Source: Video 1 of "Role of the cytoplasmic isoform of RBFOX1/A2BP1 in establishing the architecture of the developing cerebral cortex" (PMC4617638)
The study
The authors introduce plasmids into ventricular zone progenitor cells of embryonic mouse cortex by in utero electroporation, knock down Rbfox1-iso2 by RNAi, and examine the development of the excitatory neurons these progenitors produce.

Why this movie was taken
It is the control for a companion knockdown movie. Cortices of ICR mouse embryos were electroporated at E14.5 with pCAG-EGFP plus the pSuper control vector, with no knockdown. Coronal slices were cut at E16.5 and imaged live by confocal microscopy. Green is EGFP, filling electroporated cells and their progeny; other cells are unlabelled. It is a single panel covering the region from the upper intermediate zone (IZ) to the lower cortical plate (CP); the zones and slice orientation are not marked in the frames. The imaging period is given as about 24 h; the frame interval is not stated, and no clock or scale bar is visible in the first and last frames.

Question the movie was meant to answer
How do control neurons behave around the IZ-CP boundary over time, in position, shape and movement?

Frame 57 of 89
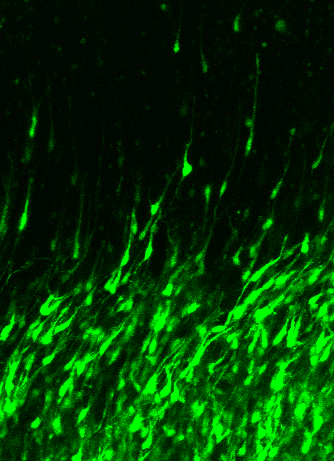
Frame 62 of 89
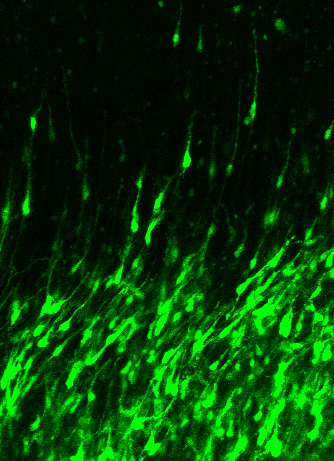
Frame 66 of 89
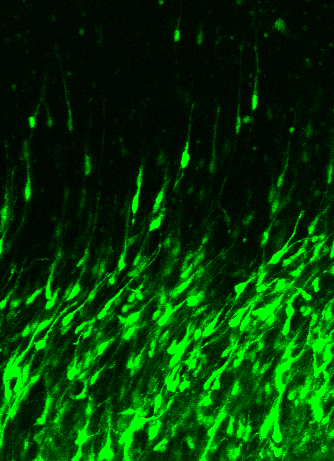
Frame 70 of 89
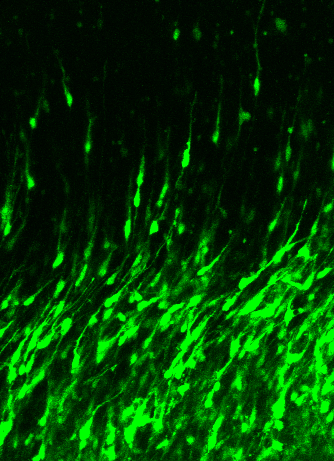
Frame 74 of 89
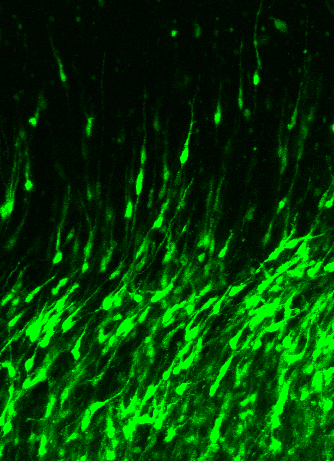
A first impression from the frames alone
Several neurons stop and round up at nearly the same depth. Frames: a neuron near one side climbs until about frame 58, then its compact soma holds almost the same depth from about frame 61 to 81. A second neuron halts and rounds up at a similar depth around frame 76 and stays there to the end. A rounded cell on the other side sits at about that level for many frames, and by frames 81-88 several somata form a loose row there. Earlier leaders passed this level, so it is not an absolute barrier. Inference: neurons may share a preferred pausing depth, such as a change in packing, matrix or a sublayer interface inside the plate. That would add a positional component to pauses the notes treat as timed within each cell. It could also be chance, or the depth at which tilted paths leave the focal plane.

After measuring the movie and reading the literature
Paused neurons share no proven stopping depth
Two migrating brain neurons in this slice pause and become rounder at about the same height, but most of the apparent row is cells still moving or an object present from the start, and pauses occur at many heights, so a special stopping layer is not shown and only a strong one can be ruled out.

What cannot be tested here comes first. There is one wide control field, no depth stack, no visible pial edge and no layer stain, so neither the cause of the pauses nor their distance from any landmark can be checked.

Young neurons climb through the cortical plate in steps: run, pause, run. The question is whether several stopped at one shared depth, which would hint at a landmark inside the plate.

Part of this is real, for two neurons. One near the left edge stops around frame 60 and holds for about 24 frames while its soma goes from five times longer than wide to nearly round. A second, about 55 px away, halts and becomes compact from frame 76 at almost the same tissue depth, 124 against 121 px after correcting for tissue drift. A third only slows and creeps on.

The rest of the 'row' weakens. The rounded body on the right is faintly visible from frame 1, before any labelled neuron arrives, and rides with the tissue. The right-hand somata that line up near frame 80 still travel at 1-2 px per frame. At least five neurons cross the level with little delay, and others pause deeper (146-180 px) or further out (31-79 px). The left neuron restarts by frames 88-89.

My first list of pauses gave no clustering. It had missed three faint or partial pauses near the level. Adding them moves the result toward the finding, with five of eleven pauses in 20 px, but still not beyond chance (p 0.13-0.29; lowest in any window 0.11). The test is also weak: it always finds six planted pauses of twelve, but four of twelve only 26% of the time. So a strong preferred depth is unlikely, and a mild one is not excluded.

In the knockdown movie, neurons also pause mid-plate at mixed depths. The fixed E17.5 control section shows no obvious mid-plate row.

The best reading, about 70% likely, is ordinary stop-and-go migration with a chance match between two cells. Crowding is possible for the left neuron, whose process converges with that of a neighbour, though it had halted before the neighbour drew level.

The source paper calls control migration smooth and reports no pause depth in the passages and Figs 1-3 examined. Saltatory pauses, and a position-linked pause beneath the primitive cortical zone, are already described. Several control slices with z-stacks, a visible pia and nuclear stain would settle it.

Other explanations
1) Shared preferred pausing depth (packing, matrix or sublayer boundary), about 12%. For: 2 clear halts plus C and up to 3 faint or partial holds within about 30 px; right-hand somata are shallower, in the same sense as the tilt of the dense front. Against: at least 5 passers, pauses elsewhere, no clustering beyond chance. Only a strong preference (about half of pauses or more) is excluded.
2) Known transient pause below the primitive cortical zone, about 8%. For: reviews describe neurons pausing there before terminal translocation. Against: neurons go 70-90 px further out and pause again; no pia or marginal zone visible; caption places the field in upper IZ to lower CP. The outer stops at ~31-49 would suit it better, also untestable here.
3) Local crowding on a shared guide, about 7%. A's process converges with that of neighbour A2, whose soma moves up to ~100-104 and stays, dim, just ahead of A from about frame 70. In Video 2 one pair on Y-shaped processes also stalls together, y~120-126, frames 65-77. 1 of 2 clear halts here. Against: A had halted (about frame 60) before A2 drew level; B and C show no such partner. A shared fibre is inferred; glia are unlabelled.
4) Leaving the focal plane, about 3%. B stays bright to frame 89 and A until about frame 83; A dims after that and A2 is blurred. Oblique motion is not excluded without z data.

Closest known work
Nearest: PMC5410752 (opened): locomoting neurons transiently pause beneath the primitive cortical zone, then make terminal translocation (it cites Sekine 2011, not opened). Same: a pause tied to position, then restart. Differs: here neurons pass well beyond the level and distance to the marginal zone is unknown. Left as new: nothing shown; only the untested possibility of a second, deeper pausing level.
PMC7644909 (opened): saltatory movement and a transient pause near the top of the plate; same comparison.
PMC4311642 (opened): GABA-A activation as a stop signal in upper CP; positional stop idea, no row or rounding in the passages read.
PMC3904877 (opened): live imaging of terminal translocation in L1 knockdown; control somata translocate continuously; no mid-plate pause level in the passages read.
PMC7596244 (opened): primate neurons show saltatory locomotion with pauses; measured below the plate.

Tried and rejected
Automatic slow-movement fraction by depth: it peaked at 0.79 in 100-120 px, which taken alone favours the finding, but the bin mixes in background specks and long-lived round objects. My first pause list left out three pauses near the level (A2, x~186, R5); the test was rerun with them. Track 'rnd' jumps from the climbing neuron at x~250 to the round body near frame 61, and the G track before about frame 76 is unreliable; kymographs separate them. Round-body brightness over time is contaminated by passing neurons; no claim. Micron scale not used: Fig. 2A does not have the movie's full aspect ratio. Video 2 was not drift-corrected, but a fixed bright speck stays within 35-41 px.

